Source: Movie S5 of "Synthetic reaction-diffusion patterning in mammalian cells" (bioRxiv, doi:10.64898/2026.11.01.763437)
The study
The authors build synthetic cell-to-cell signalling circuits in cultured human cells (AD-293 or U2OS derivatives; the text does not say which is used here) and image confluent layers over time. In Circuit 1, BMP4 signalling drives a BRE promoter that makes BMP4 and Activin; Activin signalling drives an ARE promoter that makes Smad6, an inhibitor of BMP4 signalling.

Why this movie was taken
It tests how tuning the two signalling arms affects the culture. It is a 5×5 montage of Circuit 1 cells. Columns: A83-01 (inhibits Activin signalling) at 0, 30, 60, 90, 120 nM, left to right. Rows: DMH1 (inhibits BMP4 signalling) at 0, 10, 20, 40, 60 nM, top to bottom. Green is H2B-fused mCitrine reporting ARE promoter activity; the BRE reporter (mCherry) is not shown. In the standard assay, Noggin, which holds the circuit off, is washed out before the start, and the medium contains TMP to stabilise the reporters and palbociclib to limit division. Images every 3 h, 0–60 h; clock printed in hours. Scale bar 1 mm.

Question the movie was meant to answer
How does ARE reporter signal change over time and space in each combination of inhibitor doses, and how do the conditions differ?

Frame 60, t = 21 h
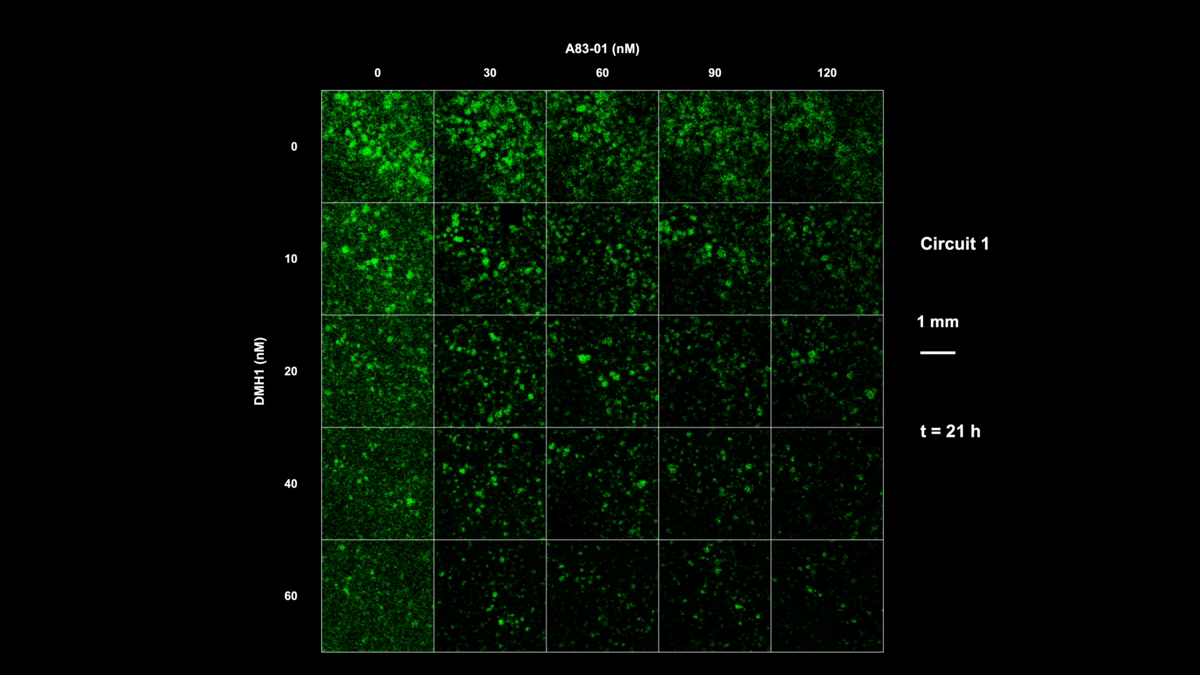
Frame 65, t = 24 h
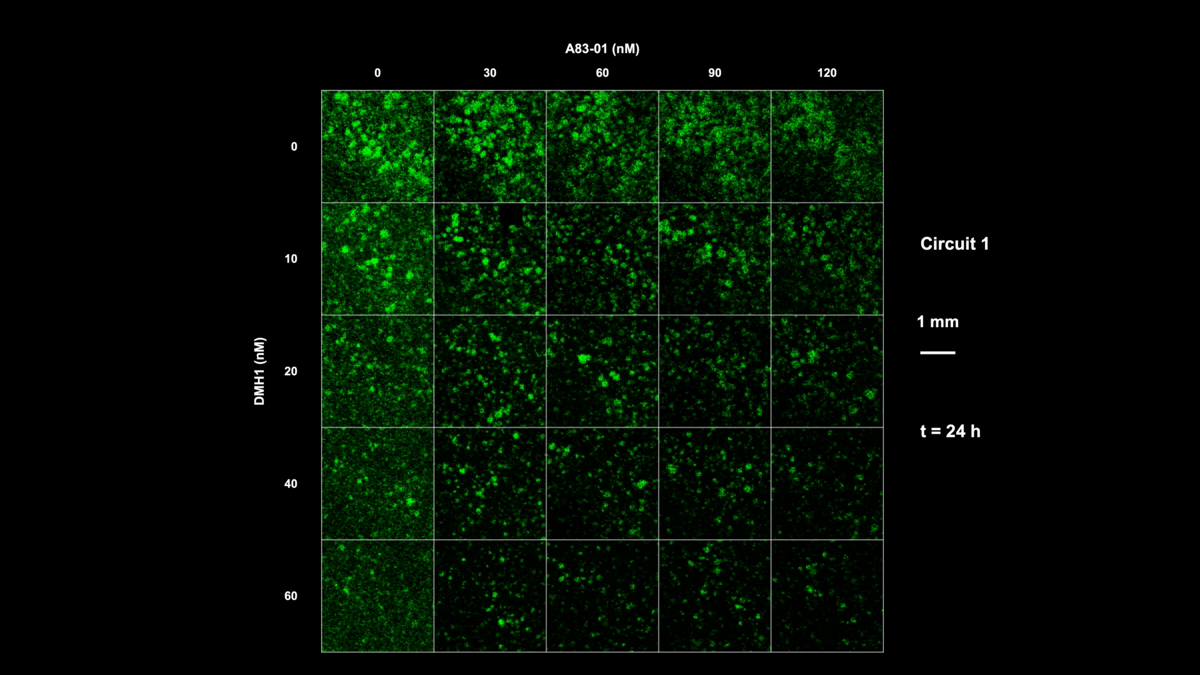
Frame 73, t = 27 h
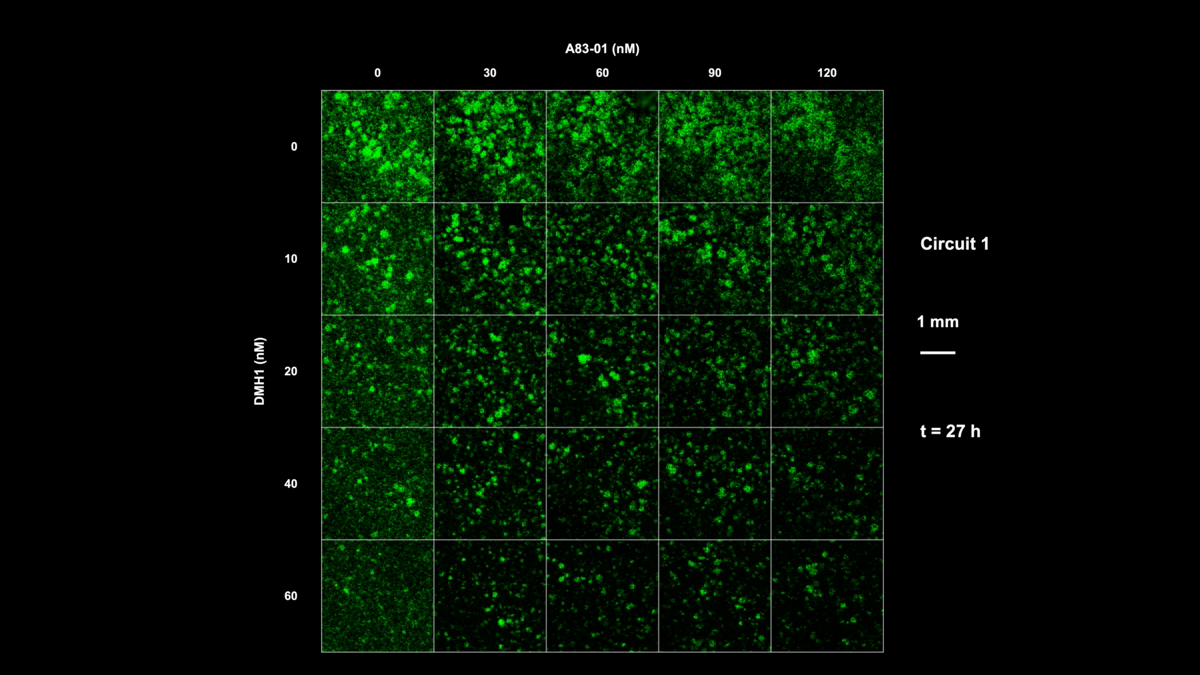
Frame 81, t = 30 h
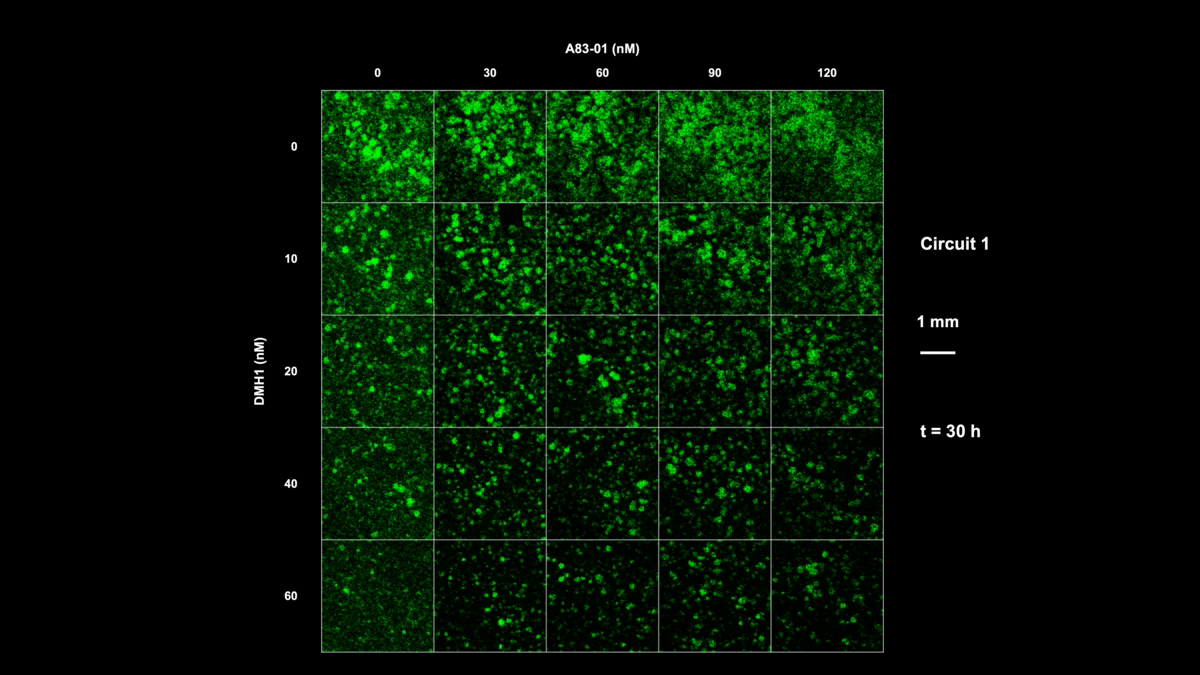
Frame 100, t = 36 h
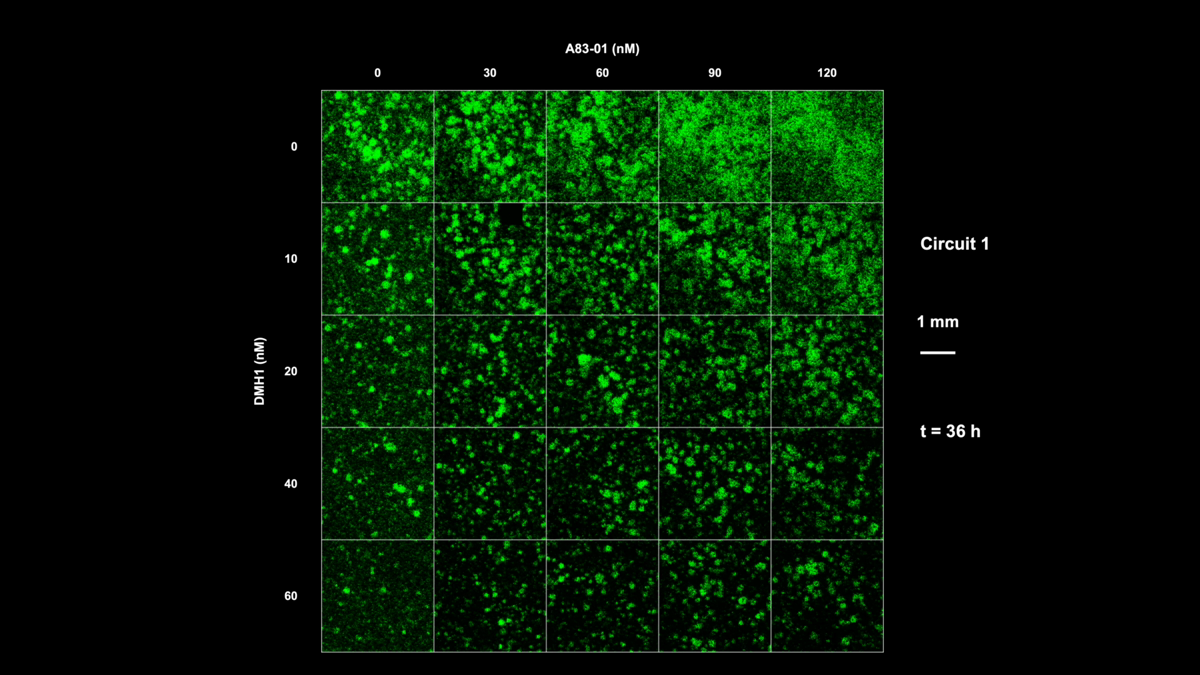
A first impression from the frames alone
Uniform activation resolves into isolated spots: background ARE overshoots and falls while foci persist. Seen: without A83-01, weak ARE signal fills the layer, peaks at about 21-30 h (earlier at higher DMH1) and then thins, leaving discrete foci on a darker field. The uninhibited layer goes from nearly confluent signal to separated spots. Inference: the background adapts while foci escape, as expected when a short-range activator is paired with a more widely acting delayed inhibitor. The decline means promoter output in background cells fell below reporter loss despite stabilisation. Fading TMP or photobleaching should dim foci and background alike, which is not what is seen.

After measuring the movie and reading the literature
Faint activation everywhere fades as bright spots grow
In all five engineered human cell layers given no Activin-receptor blocker (one well per dose), a faint signal first lights up the whole layer and then partly fades while isolated bright patches, many at new places, take over; the cause is untested, but a passing input at the start of culture fits the measurements better than the circuit's own lateral inhibition.

What is untested comes first: no movie shows Circuit 1 without Smad6, no ligand was measured, and the BRE channel is missing here. Causes below are inference.

Circuit 1 uses BMP4 to make more BMP4 and Activin; Activin switches on Smad6, which restrains BMP signalling. Green reports the Activin-driven promoter. In 5 of 5 tiles without A83-01, the Activin-receptor blocker, faint green fills the layer and then fades: medians peak at 21-30 h and end at 0.83, 0.64, 0.57, 0.53 and 0.45 of peak as DMH1 rises from 0 to 60 nM. All 20 quadrants fall, under altered gamma too, without drift in the intervals printed. No median falls in the 20 A83-01 tiles, though at 30 nM many single pixels do and output dips mildly.

Two corrections. The relative fade grows with DMH1, while the absolute fade is similar at all doses, so it is not special to 0-20 nM. And persistence of foci is a minority outcome: of 125 bright sites at 21 h, 76 dim by more than a fifth and 22 brighten; of 125 final bright sites, 25 were in the early top 5% and 47 below the median. At 0 nM DMH1, 15 of 25 hold. Similar rank turnover occurs with A83-01, so turnover is not specific.

The reporter is slow (12.4 h half-life). Allowing for that, and assuming a linear display, promoter output peaks by 9-15 h and drops two- to six-fold.

The reading that background adapts by lateral inhibition is not supported, though not excluded. At 9 h the signal is the same at every DMH1 dose (18-20) but mostly removed by 30 nM A83-01. By 15 h a DMH1-sensitive part has appeared, which could involve the circuit. The fall is no greater near foci. In Circuit 2, lacking Activin and Smad6, 5 of 15 well-lit tiles rise and fall similarly, but through another promoter and with a feedback of their own. The paper's equations gave no fall in 0 of 8 runs, that is, the median reporter never declined.

I favour a waning start-of-assay ligand pulse, about 50%; Smad6 feedback and slow TMP or medium loss remain open.

Two of four Circuit 1 clones in S8 repeat the fade; S1 does not. The paper reports domain competition and fig. S14 shows one fading clone; figs S10 and 4B show this titration only as stills. I found no description of the pulse. Transient Smad responses are well known (PMC3227652), so this is a new case of a known kind.

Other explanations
1. First reader's LALI reading, background adapts through Activin-Smad6 while foci escape (~20% as main cause). For: a DMH1-sensitive share of early output exists (6.3 at DMH1 0 v 2.7 at 60 nM, 15 h); mild dips at 30 nM A83-01; the fall is lost in medians when the Activin arm is blocked. Against: ARE reports Activin signalling itself, and a long-range ligand from growing foci should keep the background up (inference); fall persists at 60 nM DMH1; 76 of 125 early bright sites dim. No Smad6-free Circuit 1 was available, so it is not excluded. 
2. TMP loss, medium exhaustion or declining cell health (~17%). For: also in Circuit 2. Against: A83-01 tiles and late foci rise to 60 h, though rising output could mask a slow loss. 
3. Photobleaching (~5%). Against: low-signal medians at 30 nM A83-01 stay flat from about 42 h. 
4. Display scaling, drift or splicing (~4%). Against; but the S5 legend does not state a fixed display range. 
5. Cells clumping and thinning the field (~4%). Not testable at ~35 um per pixel; a fall at 400-800 um from foci speaks against it.

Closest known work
Nearest opened: PMC3227652 (passages), TGF-beta network modelling: Smad responses can be transient through receptor dynamics, I-Smad feedback or ligand depletion. Same candidate mechanism; theory, no patterned layer. PMC6303393 (Sekine 2018, passages): synthetic Nodal-Lefty pattern in HEK293; activator-only reporter declines after 50-60 h, attributed to medium or luciferin; no early inhibitor-arm pulse in the passages read. PMC13232235 (JAPI preprint, passages): local activation resolving into stable domains; no such background pulse in passages read. PMC2668365 (Clarke 2009, TGF-beta depletion sets Smad kinetics): could not be opened, title known from the reference list of PMC3227652. Left as new: only the measured rise and fall of the ARE background in this circuit's zero-A83-01 wells and its DMH1-insensitive start.

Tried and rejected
Drift, splices, gamma and single-quadrant effects as the cause. Stronger fall next to foci: not seen. Site-fate control: 12 h-lag correlations of 0.60-0.89 without A83-01 show the maps can detect persistence. My first draft used the 120 nM A83-01 tiles as that control; withdrawn, because the whole field rises there, and top-5% overlap is only 0.16-0.33 there v 0.10-0.29 without A83-01, so turnover by rank is not special to the zero-A83-01 wells. Endpoint-selected sites in S8 (fall in 12K and 15D too) not counted, being selected on the outcome. Searches on serum ligand depletion gave nothing closer. First crop missed the tiles.

